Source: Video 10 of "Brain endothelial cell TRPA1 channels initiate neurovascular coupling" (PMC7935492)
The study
The authors isolate small vessels from adult mouse brain, keep them cannulated and pressurised in a bath, and eject drugs from a micropipette onto chosen parts to test how signals in the vessel wall affect the diameter of upstream arterioles, with a focus on TRPA1 channels.

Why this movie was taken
It is a control for the drug application method. The preparation is a parenchymal arteriole with an offshoot arteriole branch; the capillary tree has been removed, leaving the post-arteriole transitional segment at the distal end of the branch. A micropipette placed next to this segment ejects artificial cerebrospinal fluid containing 1% (w/v) Evans Blue, a visible dye that marks the ejected fluid; no drug is mentioned. Mouse genotype is not stated for this movie (probably wild type). Single panel, greyscale transmitted-light view. The printed clock runs from 00:00 to 00:30 (read as min:s); dye is applied after 10 s. Scale bar 100 µm. Other objects in view are not labelled.

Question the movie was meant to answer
Where does fluid ejected from the micropipette go, relative to the different parts of the vessel?

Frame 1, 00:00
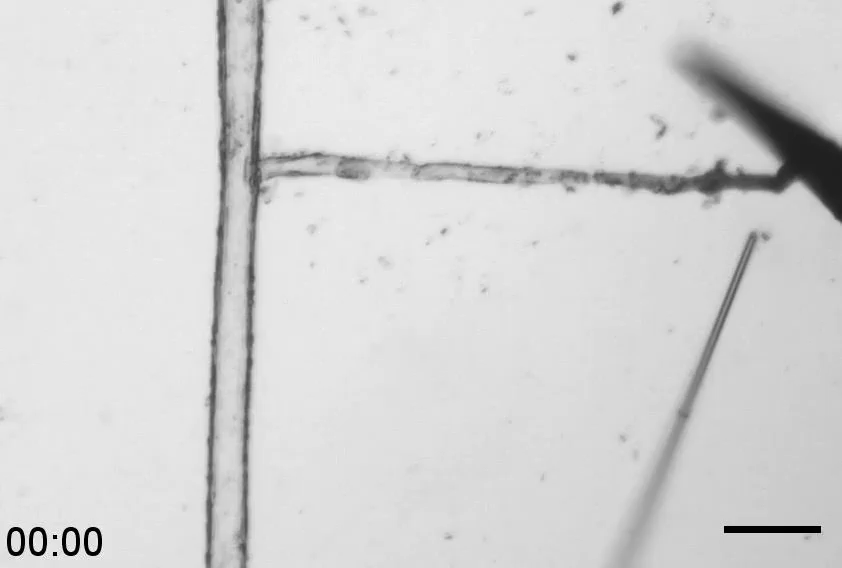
The system is a short piece of the brain's blood-supply control line: a parenchymal arteriole gives off a narrower branch, which ends in the post-arteriole transitional segment, where arteriole gives way to capillary. In such vessels, ring-like smooth muscle sets arteriole diameter, while contractile mural cells ensheath the transitional segment. Other work shows that endothelial cells, coupled by gap junctions, can carry hyperpolarisation upstream and relax that muscle, so a stimulus at the distal end can widen an arteriole hundreds of micrometres away. That inference holds only if the drug stays distal; fluid reaching the parent arteriole could act on it directly. Evans Blue will test this by showing where the ejected fluid goes.

At 00:00 the preparation is at rest, before ejection. The parent arteriole, about 40 µm across, has an open, pale lumen between two dark, continuous walls, as expected of a pressurised vessel; one frame cannot show how much tone it holds. The branch runs over 500 µm to a darker distal end whose lumen is not resolved, held probably by the thick dark tool. The micropipette tip sits roughly 50 µm from this segment but some 500 µm from the parent arteriole, and no dye plume surrounds it.

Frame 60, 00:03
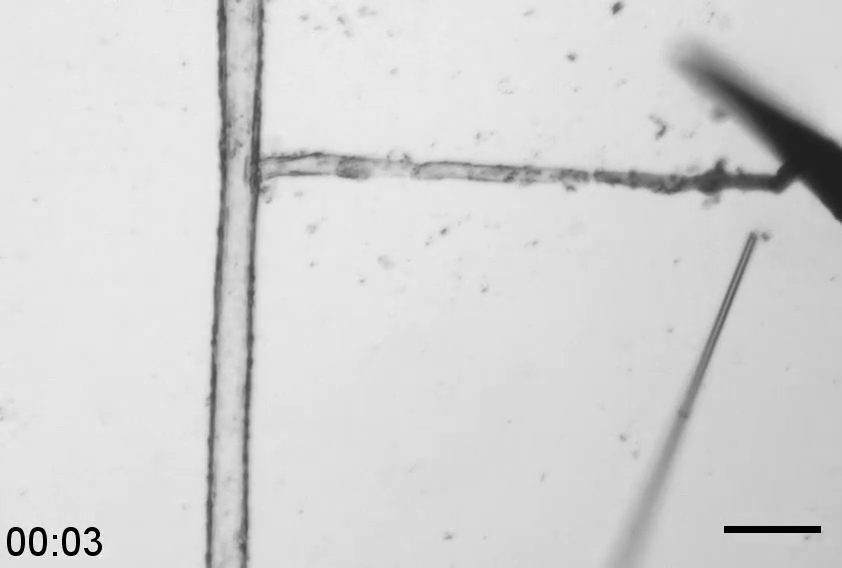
The parent arteriole stays at rest: over these three seconds, still before ejection, it keeps the same width and position, and no Evans Blue appears around the micropipette tip or the transitional segment. Its smooth muscle is therefore neither visibly contracting nor relaxing, although three seconds is too short to rule out slow vasomotion, and steady width alone cannot tell held tone from a passive, pressure-distended wall.

The branch is not quite still. It sways sideways by about 1.4 µm at mid-span, nearly five times a second as sampled, and much less near its two fixed ends, while the parent arteriole and pipette stay put. This passive flexing of a tethered tube suggests that the bath moves rhythmically, perhaps from pulsatile perfusion; with about three images per sway, the true rate could be higher. Fine particles around the branch hold their places, but they may be resting on the chamber floor and so say little about flow at vessel height.

The clear bath at the tip is the useful baseline. The transitional segment is probably not being exposed to much pipette fluid before the pulse, though a trace below visible contrast could escape.

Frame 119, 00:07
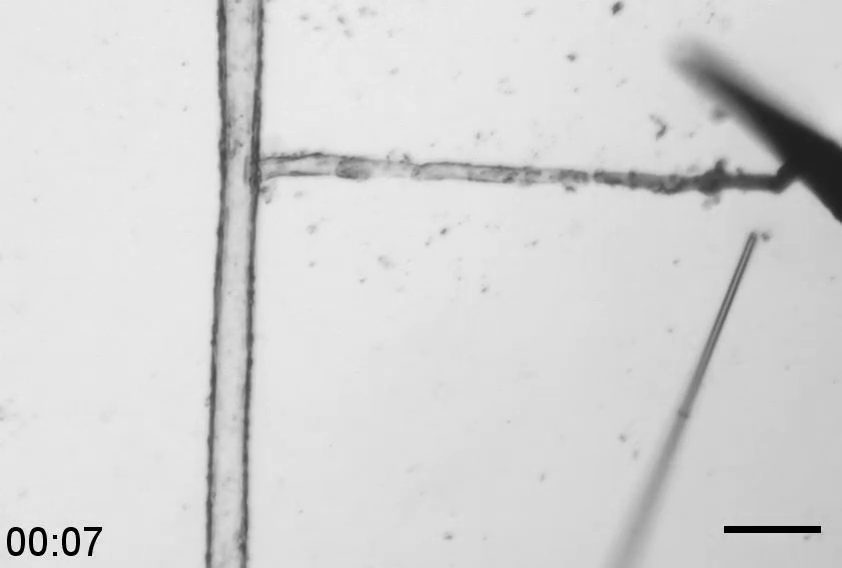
The parent arteriole is still at rest before the pulse. From 00:03 to 00:07 its two walls stay the same distance apart along its visible length, and no Evans Blue appears at the pipette tip. The branch and transitional segment stay in place apart from the small, regular sway seen from the start, still about 1.4 µm at mid-span.

The wall of the parent arteriole shows no constriction or dilation beyond frame-to-frame flicker, so its smooth muscle is either holding a steady level of force or is relaxed and passively distended; the frames cannot separate these. This extends the quiet baseline to about seven seconds, still short compared with the slow vasomotion that some arterioles show. The bath seems to pulse, but the pipette is stationary and the surrounding fluid clear, so any darkening that starts at the tip after 10 s can reasonably be read as ejected fluid rather than earlier visible leakage or a shift of the preparation.

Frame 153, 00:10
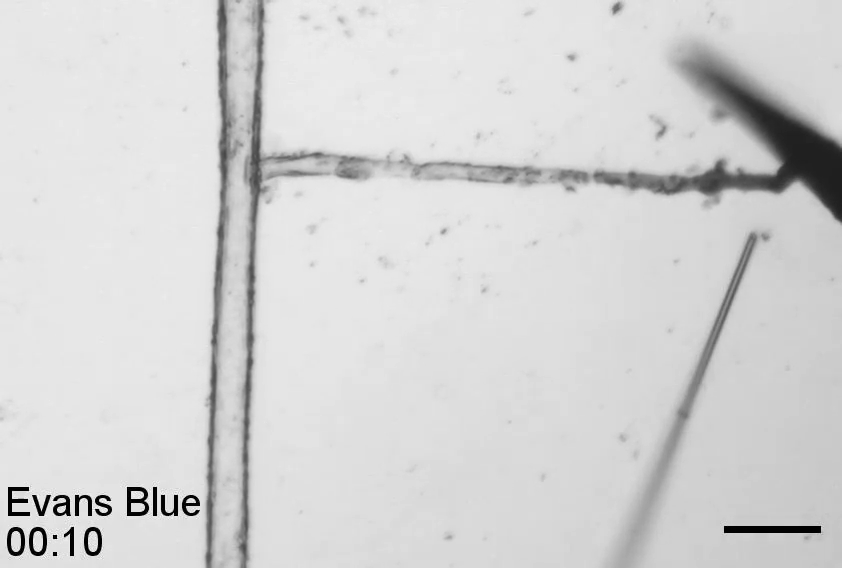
The vessel has not yet met the ejected fluid: the Evans Blue label marks the scheduled start of ejection at 00:10, but the bath between the pipette tip and the transitional segment is still clear. Fluid pushed out under pressure would be expected to cross the roughly 50 µm gap quickly, so this frame probably catches the moment just before dye leaves the tip, or before enough has emerged to absorb visible light.

The parent arteriole keeps its width through these last three seconds, so the smooth muscle shows no visible change in contraction, and the branch keeps up its small, regular sway about an unchanged resting line. This completes a ten-second baseline with no visible leak, a still pipette and a still parent arteriole. The transitional segment and the parent arteriole therefore both start the test without visible dye, and later darkening beside either one can be compared with this clear bath.

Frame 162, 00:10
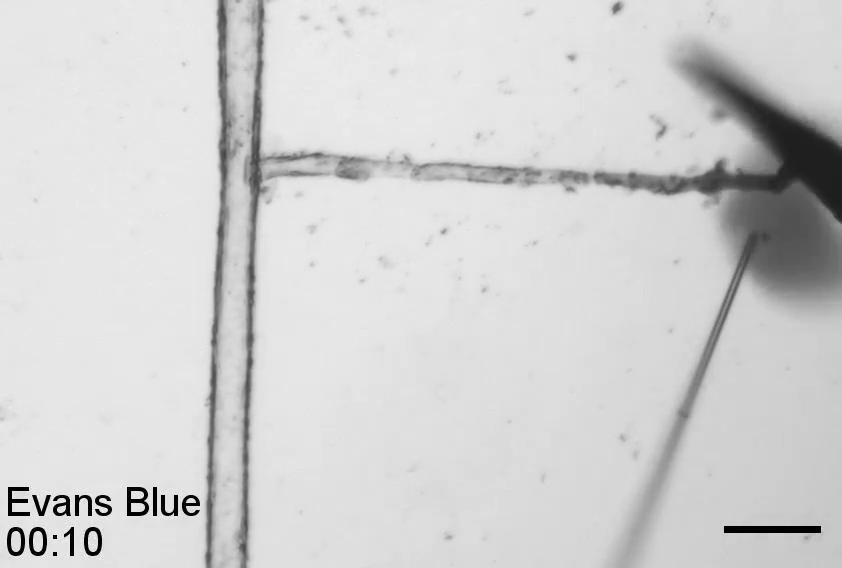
The ejected fluid now reaches the transitional segment at the distal end of the branch. Within the same clock second, Evans Blue leaves the tip as a small round puff, crosses the roughly 50 µm gap within about a tenth of a second, and by 0.4 s darkens the bath on both sides of the segment's last several tens of micrometres. Diffusion alone would be too slow to do this, so pressure-driven flow must carry most of the dye.

The cloud soon becomes lopsided: it stretches away from the parent arteriole, but extends only about 35 µm from the tip toward it. A bath current running distally is probably sweeping it that way; the pipette's outflow direction could contribute. The cloud also begins to rock across the branch, as expected if the rhythmic bath motion that sways the branch moves the dye too. Most of the branch and the parent arteriole stay in clear bath, with over 400 µm free of visible dye.

A projected view cannot prove contact at vessel depth. The parent arteriole's width is unchanged, so its smooth muscle shows no immediate response to the ejection.

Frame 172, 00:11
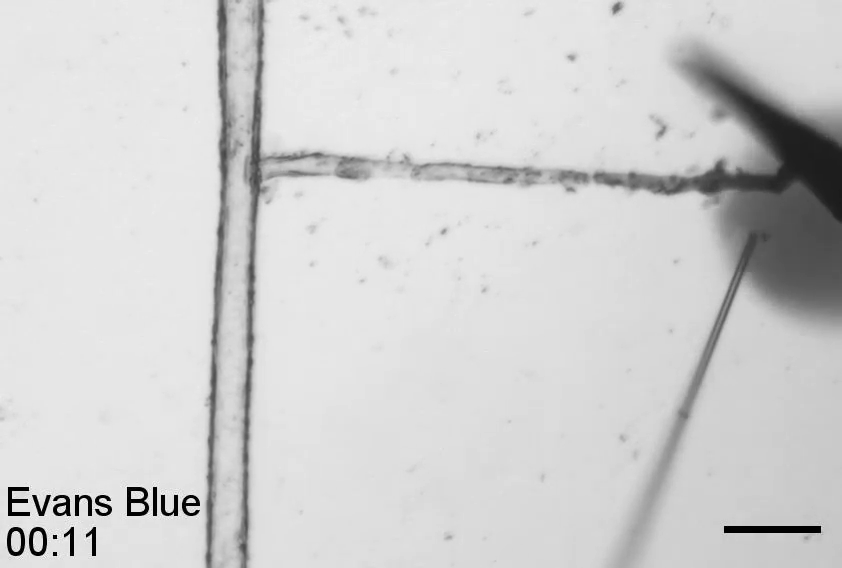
The transitional segment stays bathed in ejected fluid while the rest of the vessel remains outside it. Evans Blue is still leaving the tip: over this second the plume darkens and broadens by roughly 20 µm on the side away from the branch, yet its edge facing the parent arteriole stays within about 45 µm of the tip. Beside the tip that edge advances and retreats by some 10-20 µm, while the plume as a whole rocks across the branch by about 25 µm, nearly five times a second as sampled. The branch was already swaying at this rhythm before any dye left the pipette, so rhythmic bath motion, perhaps from pulsatile perfusion, is a better explanation than pulses in the ejection.

Only the last several tens of micrometres of the branch lie in visible dye, leaving over 400 µm of clear bath before the parent arteriole. The arteriole keeps its width, so its smooth muscle shows no response to about a second of ejection. Slower responses remain possible, and diameter changes in the dark transitional segment cannot be judged.

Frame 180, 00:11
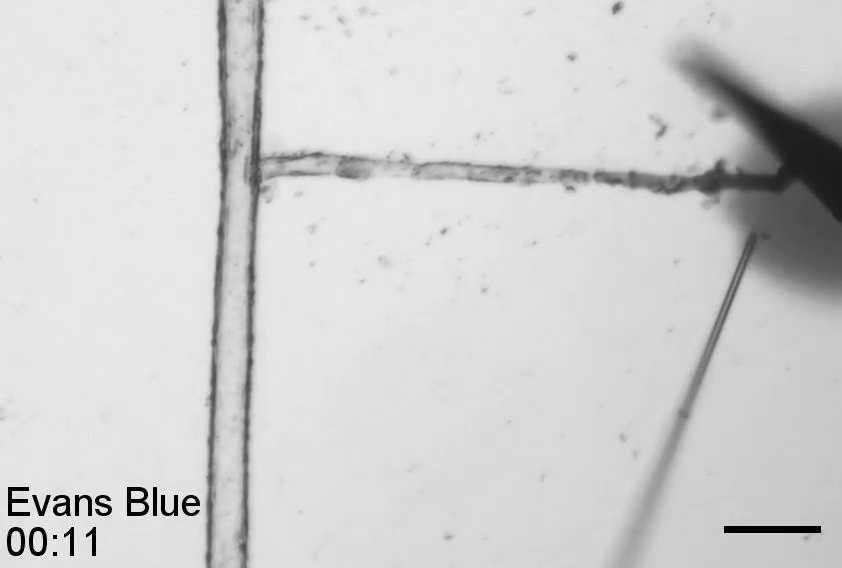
The transitional segment remains the only part of the vessel in visible ejected fluid, but the plume keeps rocking across it. Within this fraction of a second, the Evans Blue boundary on the pipette side repeatedly retreats and returns by about 20-30 µm, ending on a retreat. When it retreats, dye on the far side of the branch tends to spread and darken. Pulsed ejection should enlarge both sides together, so this roughly opposite movement adds to the case for a swaying bath current, with the branch rocking at the same rhythm.

The sway runs mainly across the branch rather than along it. Dye reaches no more than about 45 µm from the tip toward the parent arteriole, leaving over 400 µm of branch clear. The concentration around the transitional segment probably fluctuates as the plume moves. The parent arteriole keeps its width, so its smooth muscle shows no visible response, though this interval is too brief to exclude a slower one.

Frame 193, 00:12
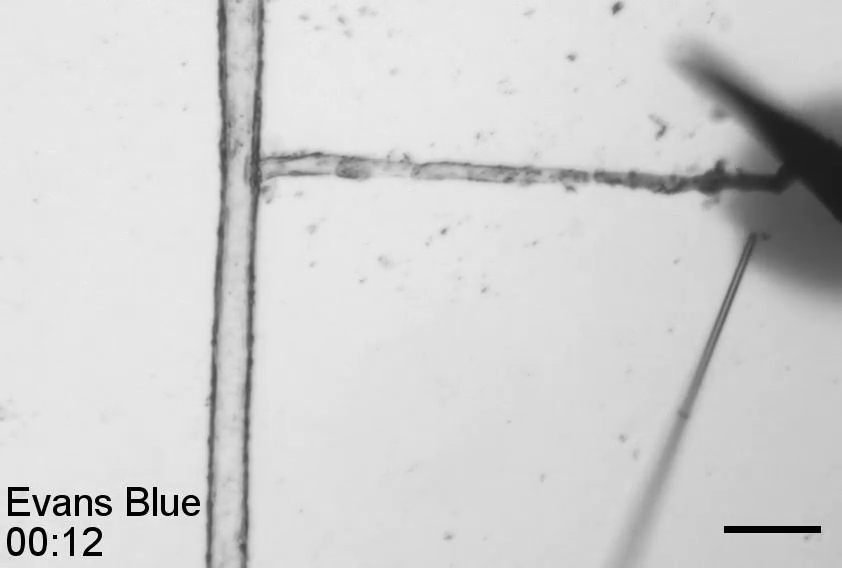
The transitional segment now sits in a roughly steady zone of exposure. About two seconds into ejection, the Evans Blue plume still sways across the branch by 25-30 µm, completing about four swings in under a second, while its reach grows by no more than a few micrometres. Dye on the far side of the branch again darkens as the pipette-side edge retreats, which supports a swaying bath current. Fresh fluid from the tip is probably being balanced by current carrying dye distally, though its onward path lies outside the view.

The edge facing the parent arteriole stays within 45-50 µm of the tip, leaving more than 400 µm of branch in visibly clear bath. The parent arteriole also keeps its width. With no drug mentioned, this means neither the jet's mechanical push nor the dyed fluid has evoked a visible upstream response so far; later responses remain possible, and the vessel's tone is untested here.

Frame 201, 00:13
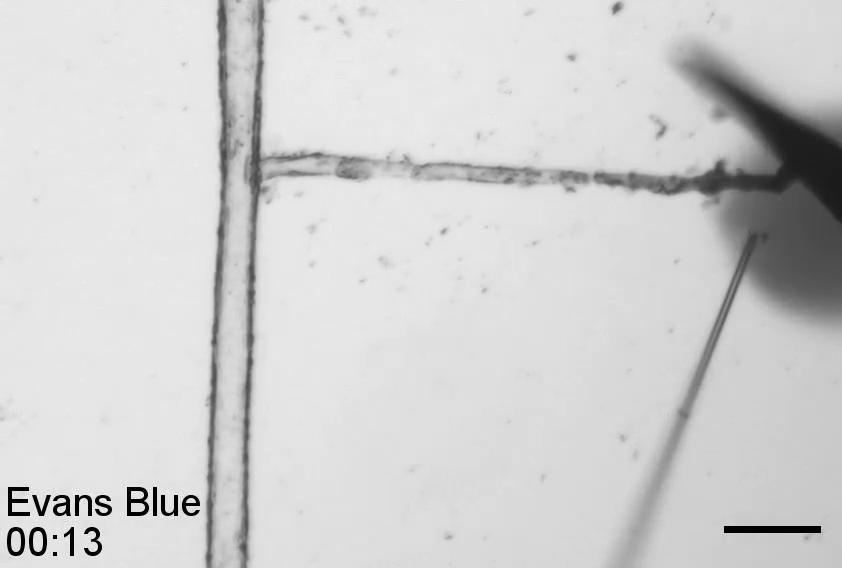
The transitional segment is still the only part of the vessel in visible ejected fluid, and its two sides are probably exposed unequally. The pipette side stays in dense Evans Blue throughout, while dye on the far side falls to roughly half its peak absorbance or less whenever the plume swings toward the pipette, then recovers on the opposite swing. The plume makes between two and three such swings of 25-30 µm, ending on the pipette side. This supports the swaying bath current, so a drug given this way would probably reach the far-side wall at a weaker, fluctuating dose without gaps, although dye above or below the vessel cannot be told from dye touching it.

The sway does not carry fluid upstream: the plume still ends less than 50 µm from the tip toward the parent arteriole, leaving over 400 µm of branch clear. The parent arteriole keeps its width, so its smooth muscle shows no visible response about three seconds into ejection.

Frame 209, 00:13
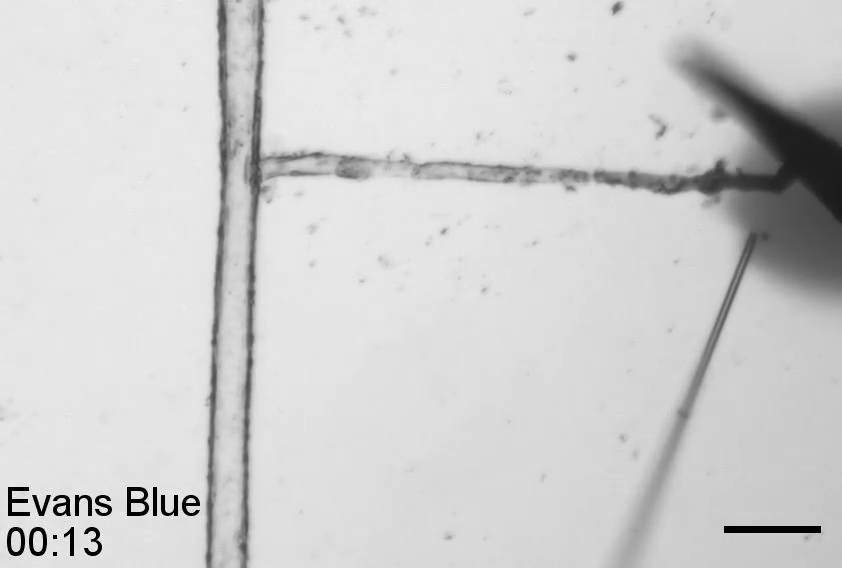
The transitional segment remains bathed in ejected fluid, with its far side again receiving more as the plume swings across it. Within about half a second, the Evans Blue edge on the pipette side retreats and returns by about 25 µm between two and three times, ending on a retreat as the far side darkens again. The pipette tip stays still and the branch moves by only about a micrometre, so the fluid itself is moving, as expected of a swaying bath current.

These swings take well under a second, whereas conducted dilations to applied drugs usually develop over seconds. The cells here would therefore probably respond to an averaged concentration, making the fluctuating delivery noted earlier less important to a diameter experiment.

The plume still ends less than 50 µm from the tip toward the parent arteriole, leaving over 400 µm of branch in visibly clear bath. The parent arteriole keeps its width, so its smooth muscle still shows no response to the ejection.

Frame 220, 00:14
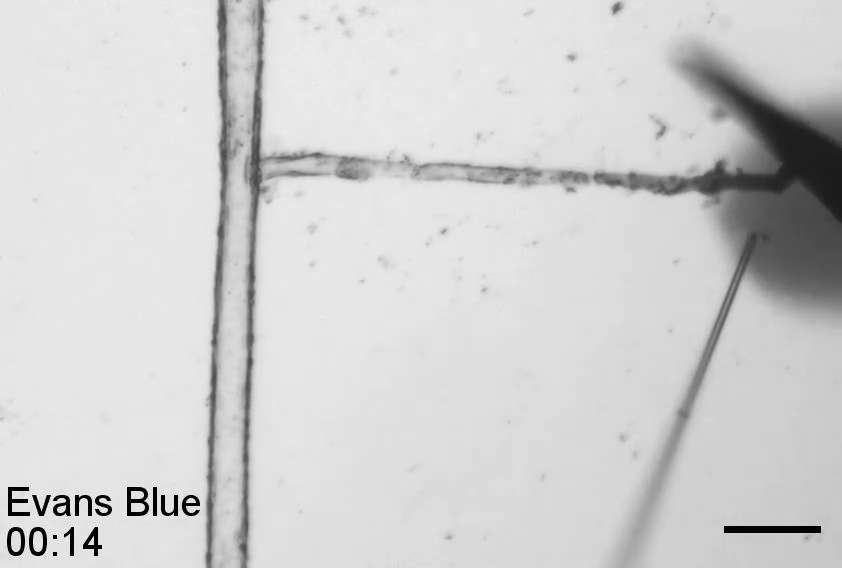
The transitional segment stays in the ejected fluid, and its exposure zone has not visibly grown about four seconds into ejection. The Evans Blue plume swings about three times toward the pipette side and back, each time by 25-30 µm, and the far side thins on each outward swing and darkens on each return. The swings reach nearly the same limits and keep the rhythm at which the branch itself sways, which fits a regular perfusion pulse or a vibration of the bath.

Along the branch the limit holds: dye ends about 50 µm from the tip toward the parent arteriole, leaving over 400 µm of branch in visibly clear bath. Continued ejection without further upstream spread suggests that distal flow removes fluid about as fast as it arrives. The parent arteriole keeps its width, so its smooth muscle shows no visible response, although slower ones remain possible.

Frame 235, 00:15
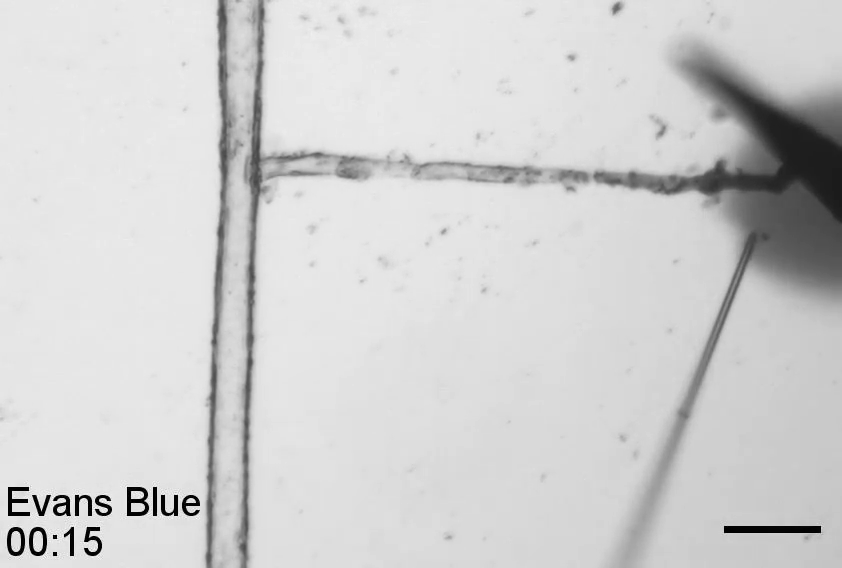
The transitional segment remains in the ejected fluid, and the dye around it is being replaced quickly. Over this second the Evans Blue plume makes between four and five regular swings of 25-30 µm across the branch. On each outward swing the far side loses some 40% of its absorbance from one image to the next, then refills as the pipette-side edge retreats. That is too fast for diffusion over tens of micrometres, so bath flow must be moving the dye. If that flow persists, exposure should probably end soon after ejection stops, which later frames can test.

The swing is no larger than before and brings no upstream spread. Dye stays within about 50 µm of the tip toward the parent arteriole, leaving over 400 µm of branch in visibly clear bath. The arteriole keeps its width, so about five seconds of ejection has produced no visible smooth-muscle response.

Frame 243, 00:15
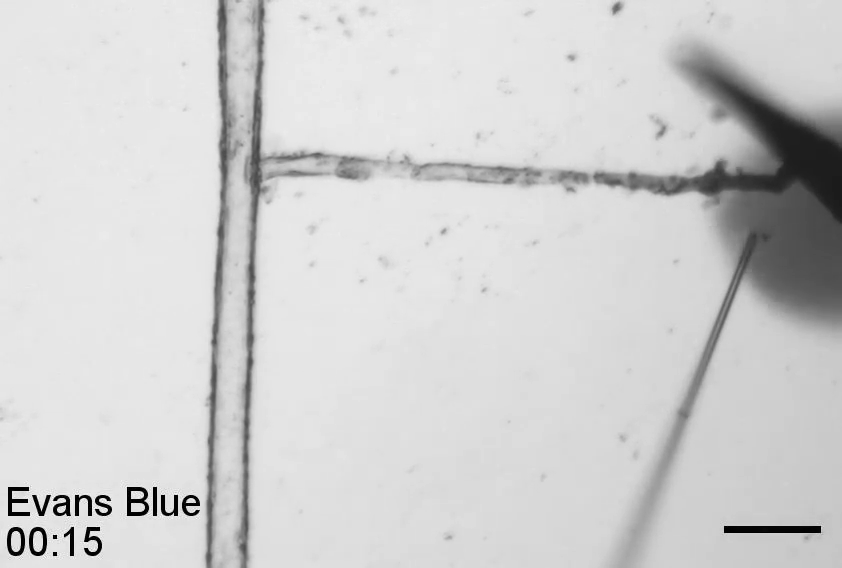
The transitional segment stays in the ejected fluid, and its exposure pattern has not changed. In about half a second the Evans Blue plume rocks toward the pipette side, back, out, back and out again, ending about 25-30 µm farther out on that side than it began. The far side of the segment thins at each outward swing but keeps more than a third of its peak absorbance, and refills on each return. The same dye-laden fluid is therefore probably being moved back and forth by the bath current, and the far wall is never fully rinsed.

Dye continues to cover the gap between tip and segment throughout, so the pipette-side wall has the steadiest supply. Along the branch, the plume still stops about 50 µm from the tip, leaving over 400 µm in visibly clear bath before the parent arteriole. That arteriole keeps its width, so its smooth muscle shows no visible response.

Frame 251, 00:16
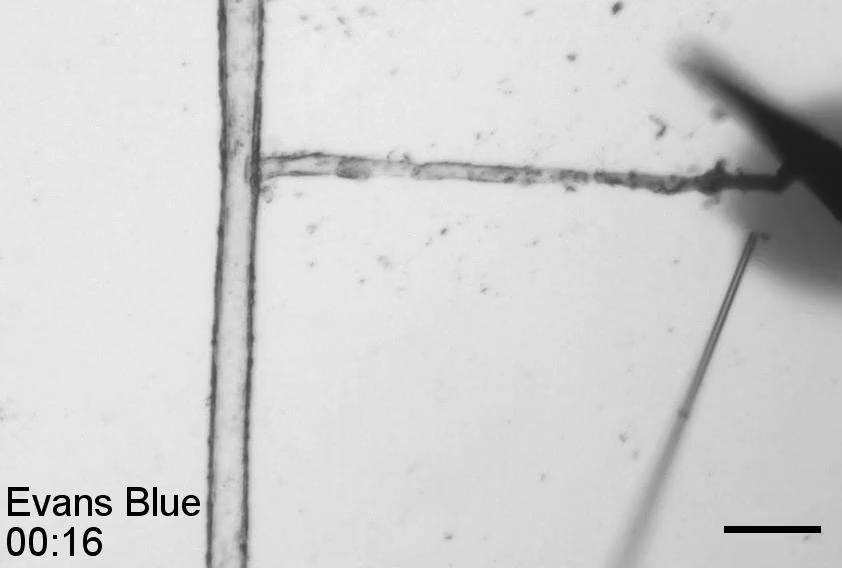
The transitional segment remains bathed in ejected fluid about six seconds into ejection, and the exposure zone is still not growing. In about half a second the Evans Blue edge on the pipette side retreats, returns, retreats, returns and retreats again by about 25-30 µm. The far side of the segment darkens as that edge draws back. These swings reach similar limits each time, as expected of a rhythmic perfusion pulse or vibration of the bath.

The branch sways with the moving fluid, but only by about 1.4 µm at mid-span, some twenty times less than the dye, and the same as before ejection. The flow is therefore too gentle to do more than flex this tethered vessel slightly, and the jet adds no visible movement of its own. Dye still stops about 50 µm from the tip toward the parent arteriole, leaving over 400 µm of branch visibly clear. The parent arteriole keeps its width, so its smooth muscle shows no visible response.

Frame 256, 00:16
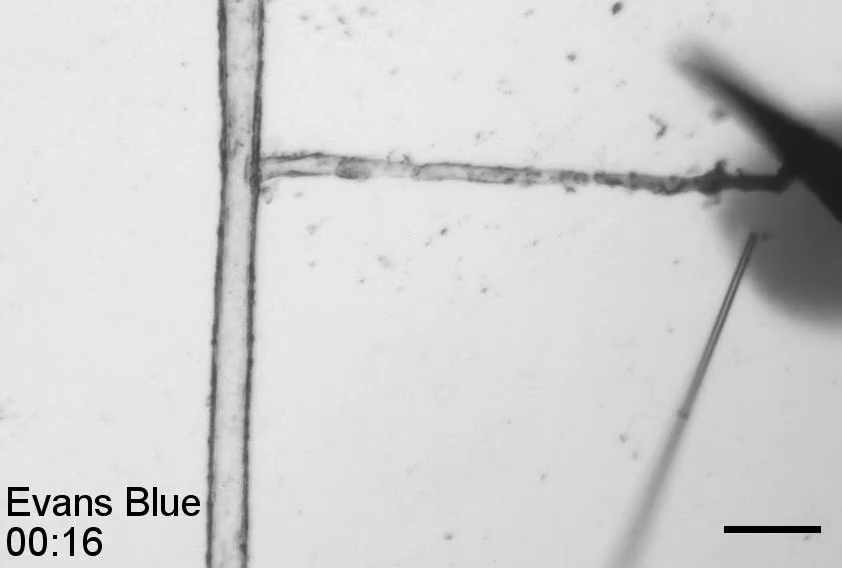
The transitional segment stays in ejected fluid, with no sign that exposure is creeping upstream. In a fraction of a second, the Evans Blue plume swings about 25-30 µm out on the pipette side, draws back, and swings out again. The far side of the segment pales at both outward extremes and is darker in between. The two outward swings reach the same limit, which supports rhythmic bath motion. A perfusion pulse or a vibration carried through the bath could each drive it; the pipette and parent arteriole, both rigidly held, stay still while the free span of the branch moves with the fluid. With only about three images per swing, the true rate cannot be read.

Dye still stops about 50 µm from the tip toward the parent arteriole, leaving over 400 µm of branch visibly clear. The arteriole keeps its width, so its smooth muscle shows no visible response after about six seconds of ejection.

